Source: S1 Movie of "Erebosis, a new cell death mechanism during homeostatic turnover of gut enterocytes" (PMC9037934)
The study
The authors examine the enterocytes, the main differentiated absorptive cells of the adult fly gut, and how they are turned over under normal, unstressed conditions, using immunostaining, electron microscopy, genetics and live imaging.

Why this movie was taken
Most observations came from fixed guts, so living tissue was filmed to follow reporter signals in individual cells without fixation. Midguts were dissected from 5- to 7-day-old adult females, embedded in 2% low-melting agarose in Schneider's medium with 10% serum, and the R4 region was imaged by confocal microscopy (40x). The enterocyte driver Myo1D-Gal4 expresses GFP (green, in cytoplasm and nucleus) and nuclear-targeted RFP (nlsRFP, magenta; overlap with green looks white). No drug, infection or wound is described. Single panel, 8 frames, one every 5 min; the printed clock (min:s, one time per channel) runs from about -5 to 30 min. Scale bar 10 µm. Whether each frame is a single plane or a projection is not stated.

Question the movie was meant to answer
How do the GFP and nuclear RFP signals of individual enterocytes behave over time in living gut tissue?

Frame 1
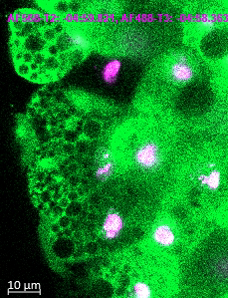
The adult fly midgut is a single-layered epithelium dominated by enterocytes, large polyploid cells that absorb nutrients through an apical brush border, store lipid and form a barrier. Intestinal stem cells replace those that are lost, so old cells must be removed without opening the barrier. Here Myo1D-Gal4 drives both GFP and nlsRFP in enterocytes, and the movie asks whether the two proteins rise and fall together in individual living cells.

Most enterocytes are now expressing both reporters: GFP fills their cytoplasm and overlaps nlsRFP in their nuclei, though GFP levels differ between neighbours. Cells at the tissue edge are packed with round compartments that exclude GFP, probably lipid droplets or vacuoles, and one bulges outward. Some nlsRFP signals are lobed or broken up, which could mean irregular nuclei or nuclei only partly in focus.

The exception is a cell wedged beside the bulging one, which retains a compact, strongly nlsRFP-positive nucleus but almost no GFP in its cytoplasm. Its nucleus shows a GFP-channel signal weaker than in neighbouring nuclei yet above its own cytoplasm, either GFP held there or RFP bleeding into that channel. Since one driver makes both proteins, it has evidently been an enterocyte. It may have degraded GFP, stopped making it while nlsRFP persists, or leaked it through a damaged membrane; a single time point cannot distinguish these.

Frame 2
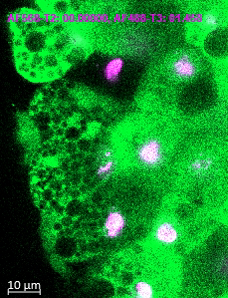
The GFP-poor enterocyte is holding a stable state rather than changing quickly. Over five minutes its nucleus stays compact and strongly nlsRFP-positive, its cytoplasm stays dark, and its boundaries with the bright neighbours stay sharp. GFP is not visibly entering from those cells, so they do not appear to share cytoplasm with it. Its GFP was lost before filming began, and retained nlsRFP argues against complete nuclear breakdown, though a membrane leak remains possible because nuclear import or binding could hold nlsRFP back.

The bulging enterocyte stays GFP-rich and intact at its rounded edge, while its GFP-excluding compartments change arrangement and apparent size. They are probably moving through fluid cytoplasm, although a small focus shift could contribute.

One lobed nucleus deeper in the tissue now shows only faint nlsRFP specks while GFP persists around it. The tissue has shifted slightly, so that nucleus has more likely left the focal plane than degraded its RFP this fast.

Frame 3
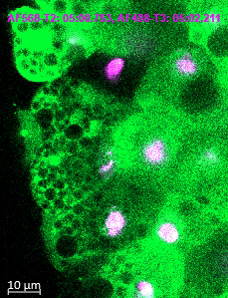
The bulging enterocyte is reorganising its interior while staying intact. Its largest GFP-excluding compartment, about 6 µm across, has gone from view, and uniformly bright GFP cytoplasm free of compartments now occupies that region and some of its surroundings. The smaller compartments remain around it and the rounded edge is unbroken. The bright zone has no nlsRFP, so it is not a nucleus coming into view. Most likely the compartments moved aside or out of the focal plane and cytoplasm took their place. Fusion or emptying of the large one is possible, but five-minute sampling cannot show it.

The GFP-poor enterocyte next to it does not take part: its cytoplasm stays dark and its nlsRFP-positive nucleus keeps its shape. Ten minutes without recovery suggests little net GFP production, and its neighbours' GFP still does not cross into it.

The deeper lobed nucleus has faded to a haze as the tissue drifts, which supports loss of focus.

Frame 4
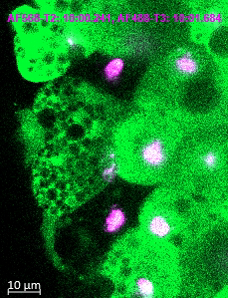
A second enterocyte has lost most of its cytoplasmic GFP in a single five-minute interval, while its nucleus has lost only part. It was already dimmer than its neighbours, but its nucleus held both reporters. Now the GFP signal has fallen by roughly three quarters in the cytoplasm, leaving faint patches, and by about half in the nucleus, where nlsRFP dominates. The nucleus stays in view and adjacent cells stay bright, so focus drift is an unlikely cause.

Stopping expression could not clear existing GFP this fast. Leakage through a permeabilised membrane fits the speed, with nlsRFP and perhaps some GFP held back in the nucleus, though RFP bleeding into the GFP channel could supply part of that residue. Rapid proteolysis, or acidification that quenches GFP more than RFP, is also possible. The nucleus is slightly narrower, not fragmented.

Bright neighbours now meet this cell along smooth, convex borders that have advanced about 3–5 µm, and one neighbour's nucleus has shifted about 3 µm toward it, so they are probably pressing in as it loses volume or tension. A rounded, darkest zone about 8 µm across lies where the cell had a GFP-excluding compartment of about 6 µm, which may have swollen. The first GFP-poor cell, unchanged, may have gone through a similar loss earlier.

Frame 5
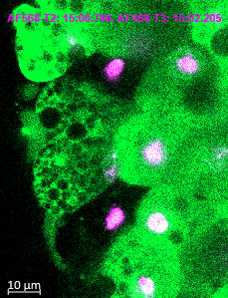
The second enterocyte has now completed its cytoplasmic GFP loss. The faint patches left five minutes ago are almost gone, so its cytoplasm is as dark as the first GFP-poor cell's. Its nlsRFP-positive nucleus is slightly smaller again and keeps its weak GFP-channel signal almost unchanged. Most of the loss came in the previous interval and this is the tail, as expected if a soluble pool leaks or is degraded or quenched to exhaustion; what remains in the nucleus may be a held-back pool or RFP bleed-through. The cell keeps sharp borders and has not collapsed or been expelled, so GFP loss comes before any removal. The first GFP-poor cell is unchanged.

Between them, the vacuole-rich enterocyte (possibly two cells, since internal borders are hard to follow) keeps its moderate GFP, but its two largest GFP-excluding compartments are rounder and wider, the larger having grown from roughly 5.3 to 6.3 µm over the last ten minutes. Swelling or fusion is possible, as is a shift in optical level. A faint, rounded GFP-containing body, about 5 µm across, has appeared just outside its free edge, where nothing was visible before. It may be a bleb or shed cytoplasm, though its source is unclear. The smooth GFP-containing lobe farther along the edge was there from the start, and its bright spot has come and gone before.

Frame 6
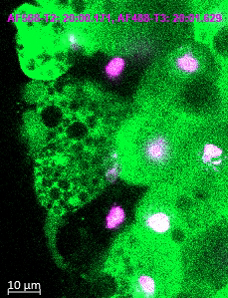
The vacuole-rich enterocyte is probably blebbing at one place on its free edge. The GFP-containing body beside the bulging neighbour has widened from about 5 to 7 µm and now appears continuous with this cell, matching its moderate GFP. The smooth lobe lower on the edge, present since filming began, is no farther out than before, and its bright spot is gone. Both lack the cell's large GFP-excluding compartments, as expected if cytoplasm pushes membrane away from a weakened cortex while organelles stay behind. This could be early membrane failure or a response to explant culture, but the cell has not visibly lost GFP. Its larger compartment has stopped widening and the second has grown little over this interval, so the swelling has slowed.

A deeper nucleus with strong nlsRFP and GFP, lobed and with detached pieces, is in view again near where the earlier lobed nucleus faded. It is probably the same nucleus back in focus, though its position differs by several micrometres. The same shift in level may exaggerate the bleb's growth, and the nucleus of the bright neighbour between the two GFP-poor cells is beginning to blur.

Both GFP-poor cells remain dark with compact nlsRFP-positive nuclei, so the second cell's loss shows no recovery.

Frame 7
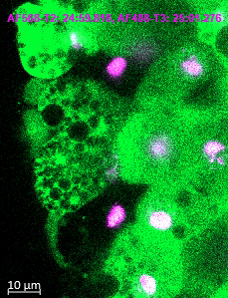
The GFP-poor enterocytes are holding their state, and no further cell visibly joins them over this interval. Both keep compact, nlsRFP-positive nuclei in dark cytoplasm, the second now about ten minutes past the end of its loss and no longer shrinking in section. Bright enterocytes touching them keep their GFP, so the loss remains confined to individual cells rather than spreading through the epithelium or reflecting general bleaching.

The vacuole-rich enterocyte has stopped extending its free edge. The bleb and the older lobe beside it persist at about the same size, and the bleb has a clearer border with the vacuolated cytoplasm, so blebbing has paused without rupture or obvious GFP loss. The larger of its two main compartments is steady at about 6.5 µm, while the other has widened slightly, to roughly 5.7 µm, by swelling, fusion or a change of optical level.

A thin GFP-containing strip still runs from its edge along the outside of the second GFP-poor cell. It may be a neighbour's cytoplasm covering that cell, but its continuity is uncertain.

Deeper in the tissue, nuclei shift by about 1–2 µm and change outline or brightness, and a dim zone beside one of them is narrowing. Tissue drift through the focal plane probably explains these changes, not nuclear breakdown or new GFP.

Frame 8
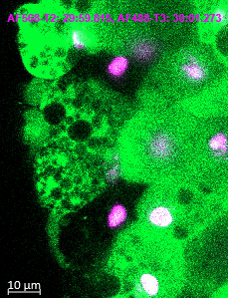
The two GFP-poor enterocytes end the movie without recovery, collapse or expulsion. The first has stayed dark for the full 35 minutes and the second for about 15 since its loss finished, yet both keep compact, strongly nlsRFP-positive nuclei. Cytoplasmic GFP loss is therefore fast and then lasting, while nuclear RFP outlives it; because nlsRFP is at the display ceiling, a slow decline could go unseen. Neither nucleus fragments as in classical apoptosis, though slower death is not excluded. Some RFPs resist acid and proteolysis well enough to stay fluorescent in lysosomes (PMC3931630), so leakage, degradation and quenching all remain possible here. Other work treats this GFP-negative, nlsRFP-positive state as early-to-intermediate erebosis, a non-apoptotic enterocyte death, and attributes loss of cytoplasmic proteins to transient membrane pores (PMC13489435); this movie does not test for pores.

The vacuole-rich enterocyte keeps its bleb, the older lobe and its GFP, without visible rupture. The second of its two main compartments has widened again and now matches the first at about 6.5 µm, up from about 4 µm when filming began.

Deeper in the tissue, one nucleus that looked lobed with detached pieces now appears rounder, and GFP fills the formerly dim zone near another. Because the nucleus of the bright neighbour between the two GFP-poor cells has blurred progressively, these are probably different optical levels of drifting tissue, not nuclear repair or GFP recovery.

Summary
Enterocytes form the gut's absorptive barrier, so each must be lost and replaced without opening a gap. One driver makes both GFP and nlsRFP, so differences between the reporters mainly reflect each protein's fate. Most enterocytes kept both from −5 to 30 min. One cell already had almost no cytoplasmic GFP at −5 min but held a compact nlsRFP-positive nucleus throughout. A second, dimmer than many neighbours but positive for both at 5 min, lost most of its cytoplasmic GFP by 10 min and nearly all by 15 min, then stayed dark; its nuclear GFP signal fell by about half and then held, though RFP bleed-through may contribute. In the same five minutes its bright neighbours' borders advanced about 3–5 µm onto it. Neither cell collapsed, fragmented its nucleus or was expelled. Meanwhile a bulging enterocyte replaced a compartment-filled zone with bright cytoplasm by 5–10 min. A vacuole-rich one gained a probable bleb between 10 and 20 min that then stalled, and its two largest GFP-excluding compartments widened from about 4–5 to 6.5 µm. Deeper nuclei blurred and sharpened, mostly through drift.

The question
GFP and nuclear RFP can uncouple in a living enterocyte: cytoplasmic GFP disappears within about 5–10 minutes while nlsRFP stays in an intact-looking nucleus for at least 15 minutes more. The movie shows this clearly, though for only one complete transition. The 5 and 15 min frames bracket it, 20 and 30 min show no recovery, and the −5 min frame shows another cell already in that state. Neighbours that stayed bright argue against general bleaching. The movie answers only partly: it does not show the mechanism, how common the change is, whether it belongs to normal turnover or explant stress, or the cells' final fate. Other work attributes such loss in erebosis, a non-apoptotic enterocyte death, to transient membrane pores (PMC13489435).

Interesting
1. Bright enterocytes bulge toward the second cell during its GFP loss, and one neighbour's nucleus shifted about 3 µm toward it. The dying or altered cell may lose turgor or cortical tension. Moderately sure of the shape change, unsure of its cause. Test with a membrane marker, volume imaging and laser ablation of junctions.

2. The second cell was dim and vacuolated before its rapid loss, yet the similarly dim vacuole-rich cell kept its GFP. Dimness may mark a slow preparatory decline, followed by a sudden switch such as membrane leakage, acidification or proteolysis, and the weak nuclear residue may be GFP held behind. Low confidence, from one event. Test with faster imaging, single-reporter controls for bleed-through, a membrane-impermeant dye, a pH sensor, an acid-resistant green protein and proteasome inhibition.

3. The bulging enterocyte gained a broad, bright, compartment-free zone within ten minutes, while the vacuole-rich cell's largest compartments grew. Compartments may have moved, fused, emptied or swollen, or focus may have shifted. The changes are clear, their cause uncertain. Test with lipid and lysosome dyes in rapid z-stacks.

